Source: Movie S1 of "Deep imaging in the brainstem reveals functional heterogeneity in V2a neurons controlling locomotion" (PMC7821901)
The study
The authors image single V2a neurons (Chx10-expressing, excitatory) in the gigantocellular reticular nucleus of freely moving adult Chx10-Cre mice. A Cre-dependent virus expresses the calcium indicator GCaMP6s in these cells; an implanted GRIN lens and a head-mounted miniature microscope collect the one-photon signal.

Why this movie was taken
It is the example of behaviour and calcium recorded together on a motorized treadmill (20 cm/s), where mice run and pause spontaneously. Top: side view of the mouse; a red square marks stationary periods. Bottom left: normalized fluorescence (ΔF/F) movie, with cells 1 and 3 labelled. Bottom right: calcium traces of four simultaneously imaged cells (1-4); red vertical lines mark stops, scored by hand from the video without seeing the calcium data. Calcium was acquired at 20 images per second. Playback is at half the original speed; no clock is printed. Whether the lens is medial or lateral is not stated for this mouse.

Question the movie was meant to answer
How, if at all, does the activity of individual V2a neurons relate to the animal's running and stopping, and does this differ between cells or between events?

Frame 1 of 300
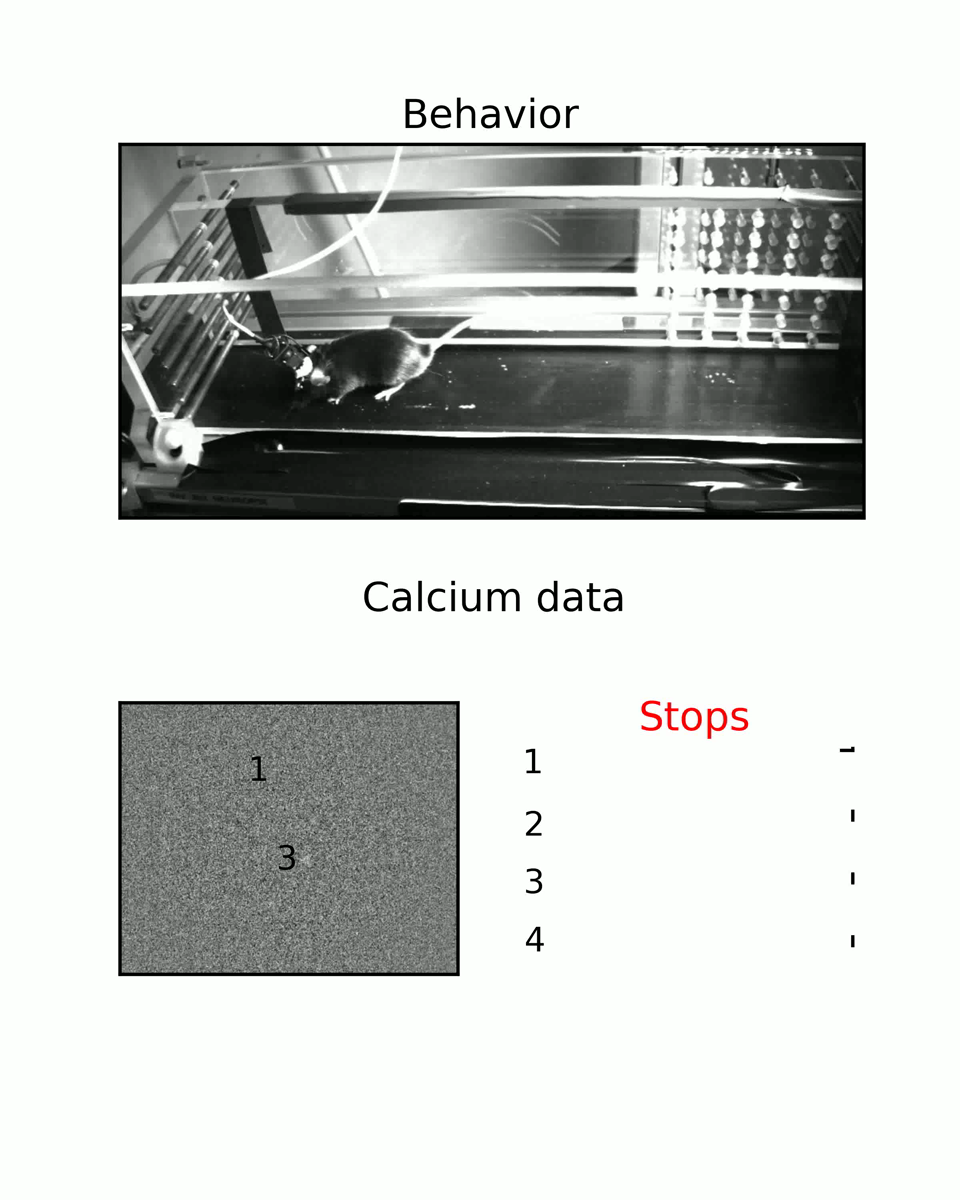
V2a neurons of the gigantocellular reticular nucleus are excitatory, Chx10-expressing cells. In slice and tracing work, the large ones send axons to the spinal cord, where they can influence the circuits that generate stepping, while small ones synapse locally [PMC8715053]. In other studies, activating V2a neurons of the rostral gigantocellular nucleus on both sides halts locomotion, through inhibition of the locomotor circuits, while activating one side turns the animal [PMC8715053]. Those experiments drove many cells together, so they cannot show what each cell does when a mouse stops by choice. Here, GCaMP6s reports the calcium that enters a neuron when it spikes. Its signal rises within a few hundred milliseconds but fades over a second or more, so it marks the start of a burst better than its end. The belt keeps moving, so a pausing mouse should be carried backward, and a stop means that stepping has ceased.

The mouse now appears to be walking near the front of the treadmill, with its limbs apart in a stride-like posture, its tail raised and no stationary marker showing. Cell 1 does not stand above the noise in the ΔF/F image. Cell 3 may show a faint spot, perhaps left by firing before the movie began. The four traces have barely begun, and one frame cannot establish a locomotor relationship.

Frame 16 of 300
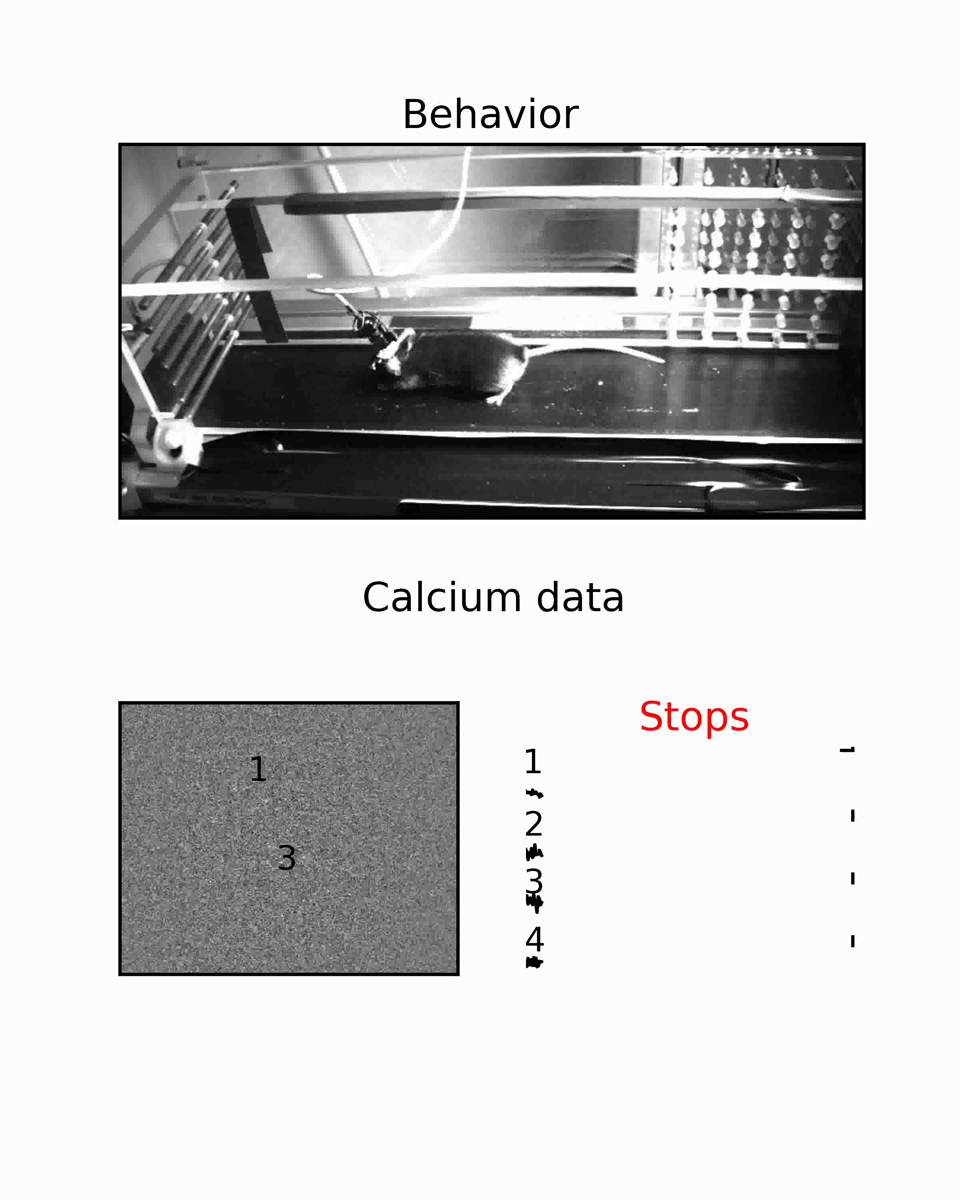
The mouse is stepping, but too weakly at first to match the belt. It drifts backward from the front of the treadmill with little change in limb posture, then one hindlimb extends behind the body and swings forward again, and the backward drift slows. That stance-to-swing switch shows the spinal stepping circuits cycling. The near-unchanged posture during the early drift makes my opening reading of walking less certain. Still, no stop has been scored, so losing ground briefly is not in itself a halt.

No V2a neuron shows a sustained calcium rise with either the drift or the recovered stepping, and cells 1, 2 and 4 only fluctuate. Cell 3 starts raised and falls by about half, as GCaMP6s would if earlier firing had ended before the movie, though bleaching could add to the fall. Locomotion can therefore proceed without large calcium transients in these cells. Steady firing, or a few spikes per step, could still be hidden, as GCaMP6s is too slow to follow individual step phases well.

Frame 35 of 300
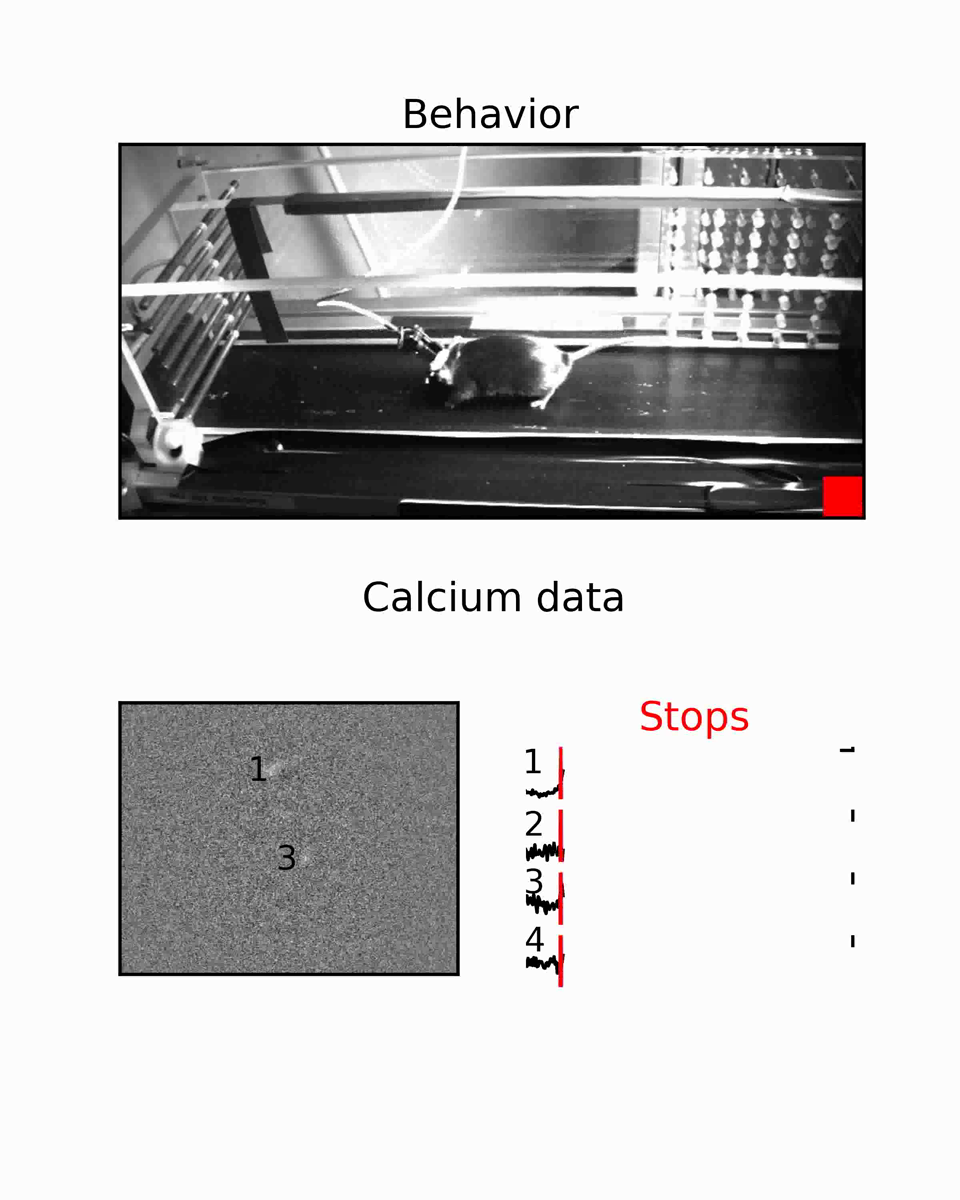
The mouse makes its first scored stop, and at least two of the four V2a neurons become active around it. Until shortly before, its hindlimbs alternate between extending behind and swinging forward, so it roughly holds its place against the belt. Stepping then ceases: the limbs keep almost the same posture while the belt carries the animal backward.

Cell 1 stays near baseline during stepping, then begins to climb just around the stop, rising steeply as it is scored. Cell 3 rises too, and both brighten locally in the ΔF/F image, which favours spiking over a field-wide movement artefact. Cells 2 and 4 are harder to judge, as their latest changes barely exceed their earlier jitter.

Because GCaMP6s lags spiking, cell 1 probably began firing slightly before its calcium rise. That fits a contribution to halting, perhaps through spinal inhibition, but hand scoring is too coarse to settle the order. Postural or sensory feedback from stopping could also recruit these cells, and one event cannot show a consistent relationship.

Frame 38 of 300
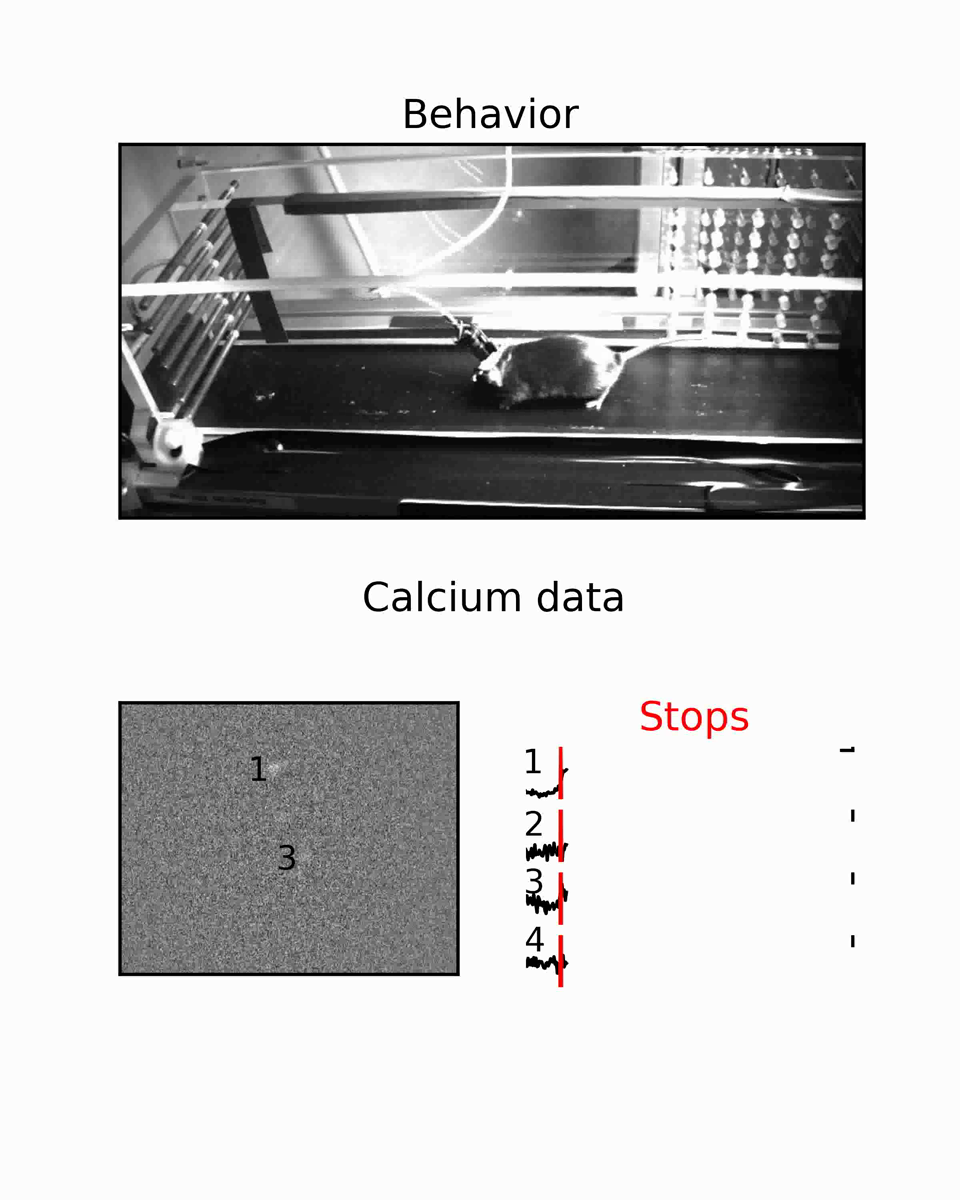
The mouse is still not stepping visibly: its hindlimb stays extended behind the body, its posture barely changes, and the belt keeps carrying it backward. The stationary marker nevertheless disappears partway through this interval. Either the scored pause was very short, with stepping about to resume in a way I cannot yet see, or the marker does not span the whole pause. Its disappearance is therefore weak evidence for a restart.

Cell 1 keeps its calcium high after its steep rise and remains visible in the ΔF/F image, whereas cell 3's smaller rise has already eased. Cells 2 and 4 remain within their earlier jitter, so the stop recruits these V2a neurons unequally. Cell 1 may have fired a stronger or longer burst, but GCaMP6s decays slowly, so its high signal does not prove that it is still spiking. Cell 3's quick dip is close to its noise and may not mark the end of firing.

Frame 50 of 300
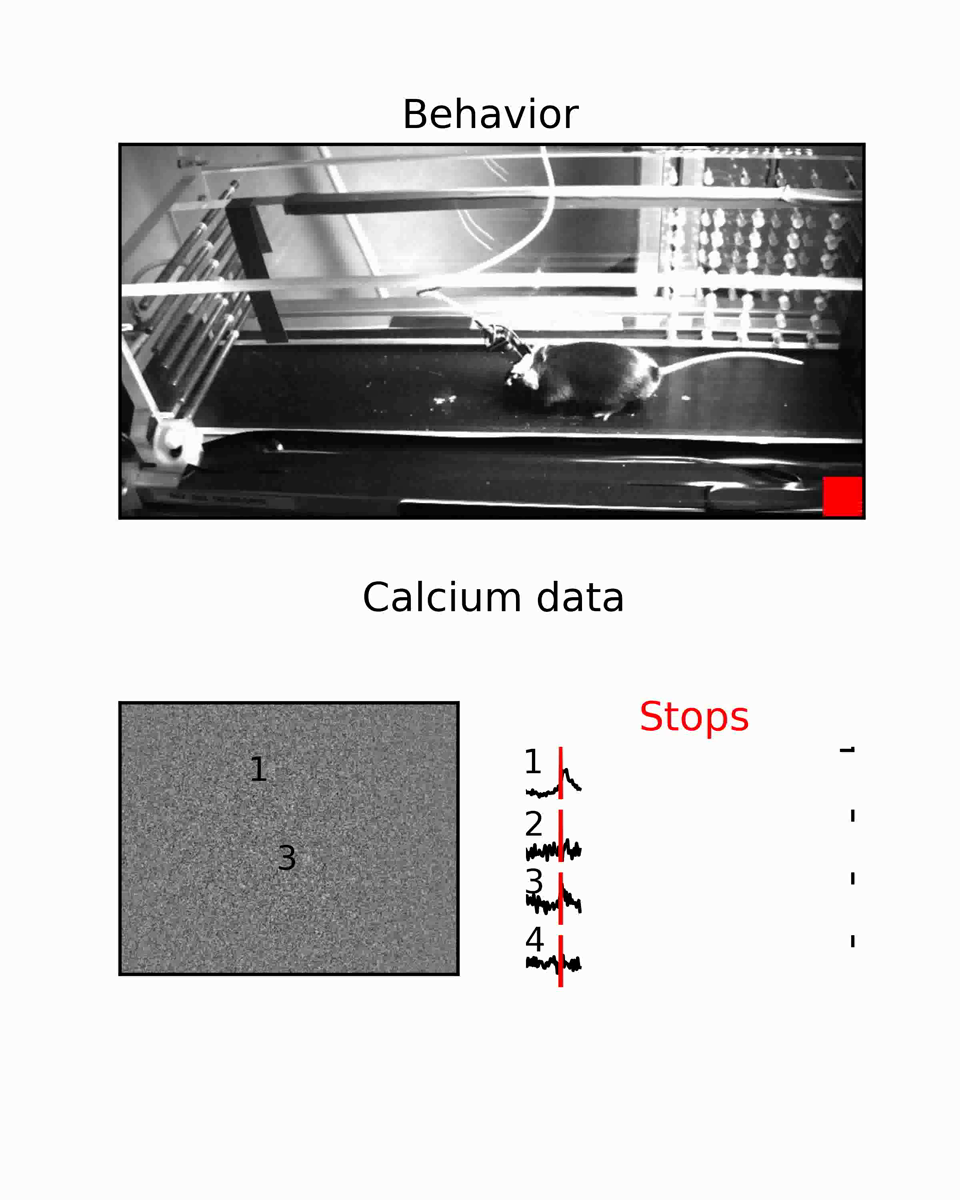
The mouse stays halted for a few more frames, restarts stepping, then is scored as stopping again. Its trailing hindlimb stays planted well after the marker cleared, then swings forward, moves back through stance and swings forward once more, so the animal roughly holds its place against the belt until the stationary marker returns at the end. The marker therefore does not span the whole pause.

Cell 1's calcium is already past its peak and falls by about 40% before the first hindlimb swing. It then drops most of the way to baseline as the limbs cycle, and its spot fades from the ΔF/F image. Its firing probably dropped while the limbs were still, so the first burst is tied to the halt rather than to stepping, and its end came before the visible restart. Cell 3 also settles, while cells 2 and 4 only jitter.

No cell clearly rises with the new stop. Cell 1 was already climbing by the first one, so recruitment may differ between halts, but GCaMP6s lag means a response could still emerge.

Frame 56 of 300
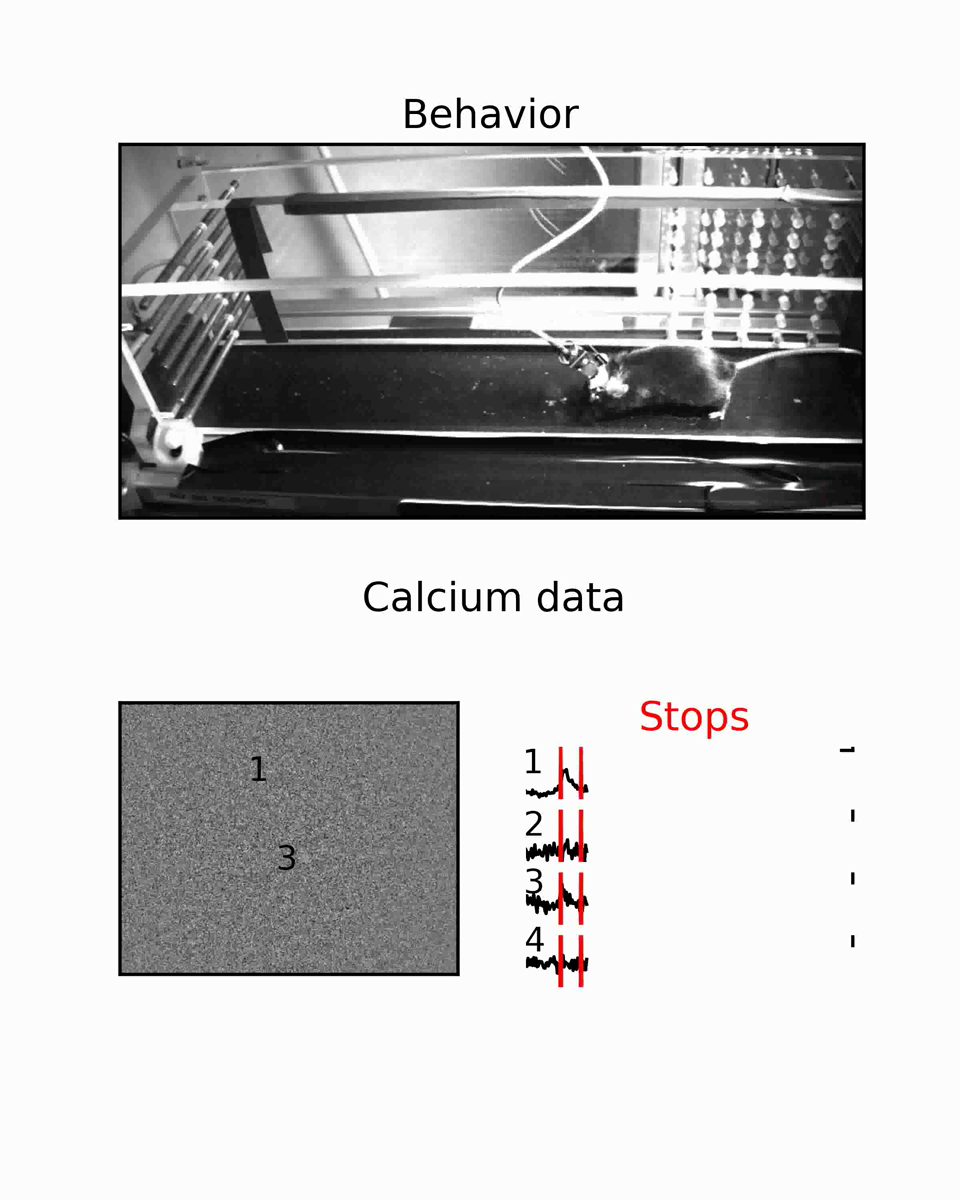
The mouse halts a second time, and none of the four V2a neurons gives a clear calcium response. After one last backward shift of the hindlimb early in the pause, its limbs hold nearly the same posture and the belt carries it backward, so the spinal stepping circuits have apparently stopped cycling. The stationary marker disappears before any new swing is visible, much as it did in the first pause.

Cell 1's calcium keeps falling toward baseline, its spot stays absent from the ΔF/F image, and any upturn at the very end is within jitter. More time has now passed since this stop than cell 1 needed to peak after the first, so GCaMP6s lag no longer easily explains the silence. A large burst in cell 1 is therefore not required for every halt. This stop may recruit other V2a neurons or different brainstem pathways, or cell 1 may follow some feature of the first halt, such as its posture. Weak firing could still hide beneath the decay.

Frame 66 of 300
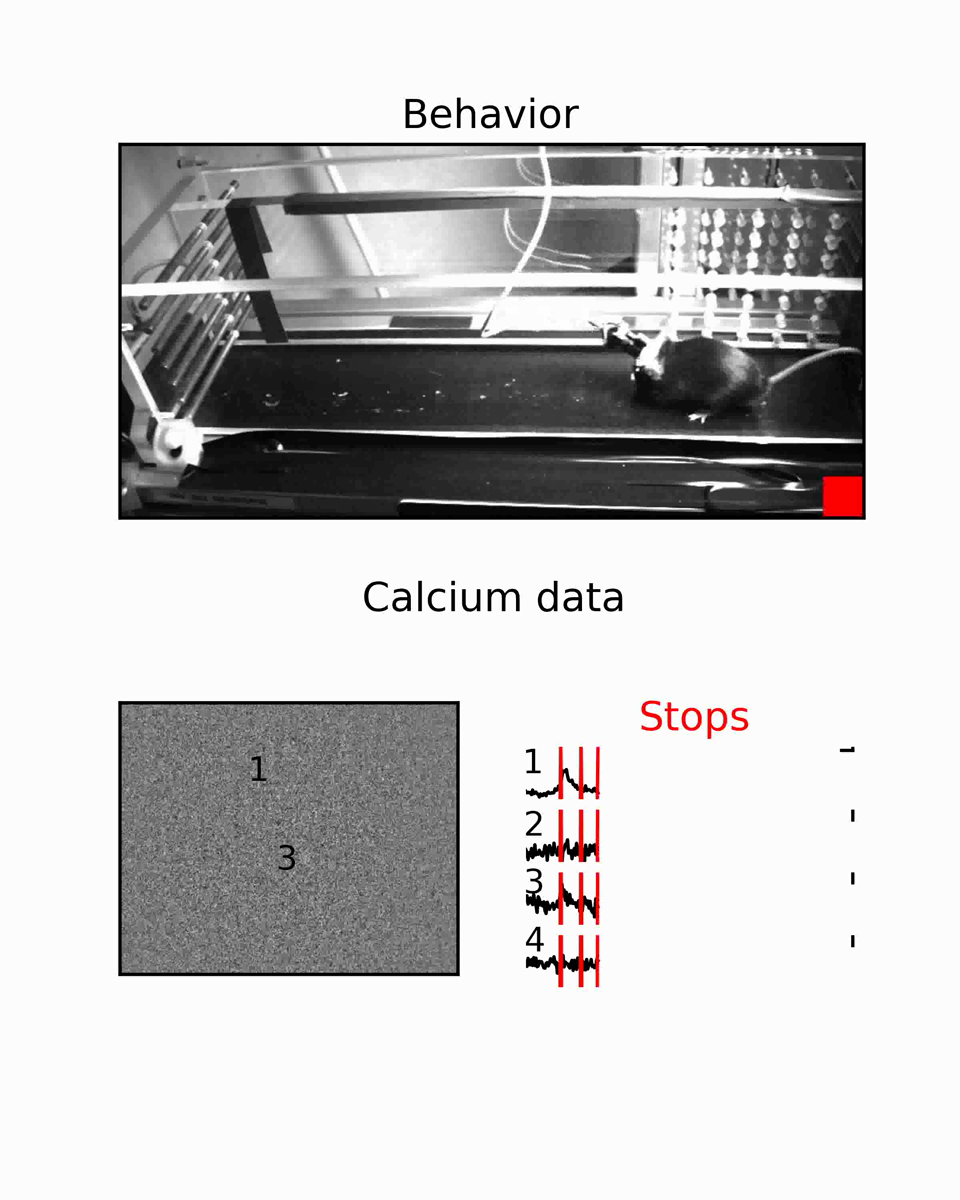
The mouse restarts stepping, outpaces the belt, then makes a third scored stop, again without a clear calcium rise in any of the four V2a neurons so far. Its head lifts while the belt is still carrying it backward. The hindlimb then swings forward, passes back through stance and swings forward again, and the animal regains ground before it is carried back at the new stop.

Cell 1 does not rise during this active stepping, which supports its burst having been tied to something about the first halt rather than to locomotor drive. Its decay stalls slightly above baseline, at roughly 15% of the first peak, and ends only around the new stop. A little firing after the second stop could therefore be hidden in the tail. Unlike at the first halt, cell 1 is not climbing as this stop is scored, but GCaMP6s could still reveal a later response.

Cell 3 dips during the forward push. Its firing might have fallen, but faint texture appears across the ΔF/F image at the same time, so brain movement is at least as likely. Cells 2 and 4 only jitter.

